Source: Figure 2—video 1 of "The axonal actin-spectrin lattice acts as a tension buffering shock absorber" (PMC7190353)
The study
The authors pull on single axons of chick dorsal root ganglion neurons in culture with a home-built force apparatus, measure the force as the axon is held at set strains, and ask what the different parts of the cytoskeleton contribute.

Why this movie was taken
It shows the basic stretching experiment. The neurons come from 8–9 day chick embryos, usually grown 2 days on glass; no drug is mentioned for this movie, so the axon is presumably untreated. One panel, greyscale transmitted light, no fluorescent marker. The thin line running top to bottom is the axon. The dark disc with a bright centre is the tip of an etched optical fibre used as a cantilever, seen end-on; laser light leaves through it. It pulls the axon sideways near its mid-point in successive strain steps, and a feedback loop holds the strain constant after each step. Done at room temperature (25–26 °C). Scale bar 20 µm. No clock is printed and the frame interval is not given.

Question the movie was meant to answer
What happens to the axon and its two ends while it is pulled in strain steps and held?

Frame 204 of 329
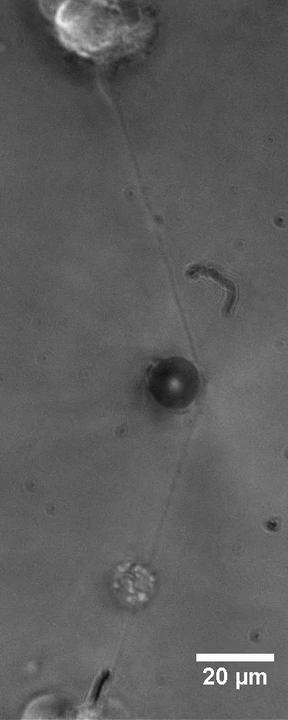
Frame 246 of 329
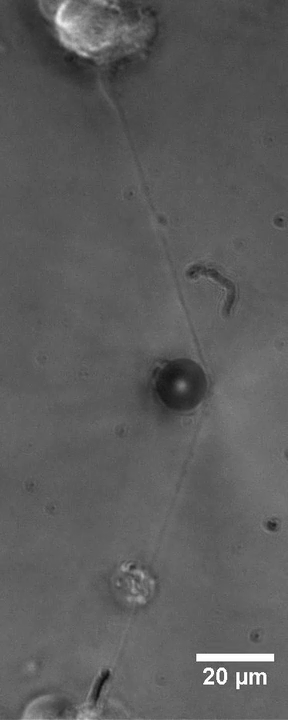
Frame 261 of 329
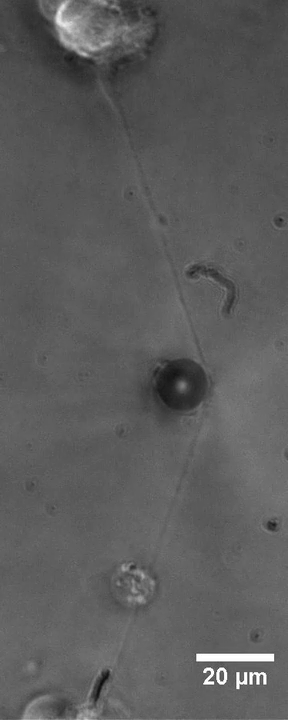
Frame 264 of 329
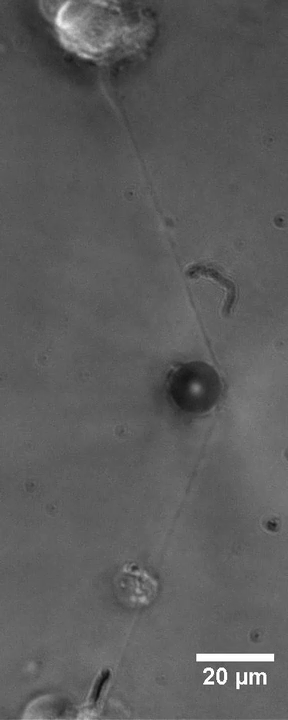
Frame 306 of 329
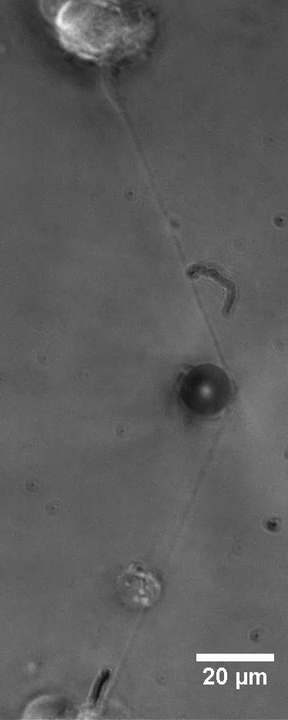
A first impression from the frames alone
The slow forward advance after a step becomes a larger share of the movement at higher strain. By my earlier estimates the fast sideways movements are about 9, 9, 6 and 3.6 µm. The slow advances that follow are about 1, 1, 1.8 and 2.6 µm. The slow share therefore rises from roughly a tenth in the first two steps to about two fifths in the fourth, and the approach visibly decelerates (264 to 271 to 285 and beyond). A strained axon whose spectrin repeats unfold or whose crosslinks detach would let a flexible cantilever creep forward like this, more so at higher load. The alternative is that the feedback loop converges more slowly when the fibre is bent further. In either case the hold is not at constant strain from its first moment, so early force relaxation would be mixed with some extra stretching.

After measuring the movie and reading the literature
Stretched axon keeps lengthening during supposed hold
In one filmed nerve fibre pulled sideways in four steps, the probe kept creeping forward after each pull, and the creep grew from about a tenth of the movement in the second step to almost half in the fourth; ordinary pulling geometry with a flexible probe is enough to account for that growth, though what drives the creep is untested.

What is missing comes first: the movie has no force, base position or clock, and it is one axon in one run. The cause of the advance cannot be tested here, and the one attempt to fit equally spaced feedback set-points to steps 2-4 failed.

The observation holds. The movie contains 110 distinct images shown three times. With about 0.01 µm tracking noise, the first-image jumps are 8.8, 8.9, 6.3 and 3.6 µm, and the later advances 1.5, 0.9, 2.0 and 2.9 µm. Most of the first advance is probably a step caught in progress. Among the three clean steps the slow share rises in both comparisons, from 0.09 to 0.45, or from 0.07 to 0.28 with a later cut. Debris on the glass stays still, disc and laser spot move together, and the axon's angle increases. In step 4 nearly half of the strain increase follows the first image. Strain was therefore not constant from the start of the nominal hold in this run.

The molecular reading is not needed. A thread pulled sideways resists more as it bends, because more of the pull becomes lengthwise stretch. A flexible probe then completes less of each movement at once. An elastic axon with slow feedback fits the whole run to 0.035 µm; a linear viscoelastic axon with preset base steps fits to 0.019 µm with more parameters. Neither contains unfolding. I cannot separate them. The Methods' no-overshoot algorithm and the equal strain increments of steps 3 and 4 favour feedback; the near-logarithmic course and the flat strain traces elsewhere in the paper speak against slow feedback. End slip is real but small.

The nearest known work is the source paper. It reports tension relaxation whose slow part is larger at higher strain, which could feed such creep and keeps the molecular reading open at low odds. It does not report the advance: its legend says strain is held constant, and Figure 2B shows flat strain in a run of seven 0.01 steps, different from the four larger steps filmed. The movie therefore does not show that the published force curves are affected. If similar settling occurred there, early relaxation would be mixed with continued stretching; this is inference.

The only other movie shows a release and cannot test repetition. My searches found no report of this advance, but the apparatus paper was not available. A log of base position and force, or the same steps on an elastic thread, would decide. The movement is real, its growth most likely comes from instrument and geometry, and its use is as a caution about this movie.

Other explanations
1. Passive creep of a linear viscoelastic axon, base nearly still: about 40%. For: with equal base steps it fits at 0.08 µm (9 parameters); with free base steps 0.019 µm, late advances 0.16, 0.70, 1.56, 1.89 µm (11 parameters); generic parameters already give shares rising from 0.02-0.03 to 0.29-0.39; near-logarithmic course. Against: the legend says strain was held by feedback, and the free fit needs unequal base steps (10.9, 11.2, 10.4, 8.5 µm).

2. Load-dependent spectrin unfolding or crosslink detachment needed for the growing share: about 8%. For: in the paper's own data the slow part of tension relaxation is larger at higher strain (Figure 5-figure supplement 4), and its model uses unfolding. Against: both models above reproduce the growth with no strain-dependent molecular event. There is no force trace or perturbation for this run, so it is untested, not excluded.

3. Slipping ends as the main cause: about 3%. The soma is dragged about 1 µm in all, mostly in the fast steps: 1.75 to 3.38 px in y from frame 261 to 267, then 0.35 px more in y and 0.5 px in x during hold 4. Extrapolated pivots do shift 1-3 px per hold, so a minor contribution is real.

4. Drift, focus or tracking error: under 2%.

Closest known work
Nearest: PMC7190353 (opened; the source). Same: axon, apparatus and steps, with slower tension relaxation at higher strain. Different: it treats strain as constant and does not report the tip advance. What is left as new is only that in this one filmed run strain was still rising during the hold.

PMC12055646 (opened): fibronectin fibrils pulled sideways, held, and seen to relax; no growing advance in the passages read. PMC4532915 (opened): review of tension and axon growth; background only. PMC9583024 (search opening only): axon viscoelasticity model. Seshagiri Rao 2013 (the apparatus) and Dennerll 1989 were not found in the searches and not read.

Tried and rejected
Threshold centroid jumped by 6 px in frames 78-101 when debris changed the mask; replaced by template matching. Axon-bead and rounded-cell tracking failed after the early steps and was not used. Laser-spot offset as a proxy for fibre bending: too small and confounded. Feedback with relaxation: 0.016 µm, but 12 parameters and set-points never reached. Feedback with equal strain increments in steps 2-4: failed, 0.245-0.249 µm. My first draft preferred feedback at 65%, partly on a comparison in which its set-points were free and the passive model's base steps were not; with equal freedom that advantage disappeared, so I lowered it. Dating the images: no clock.

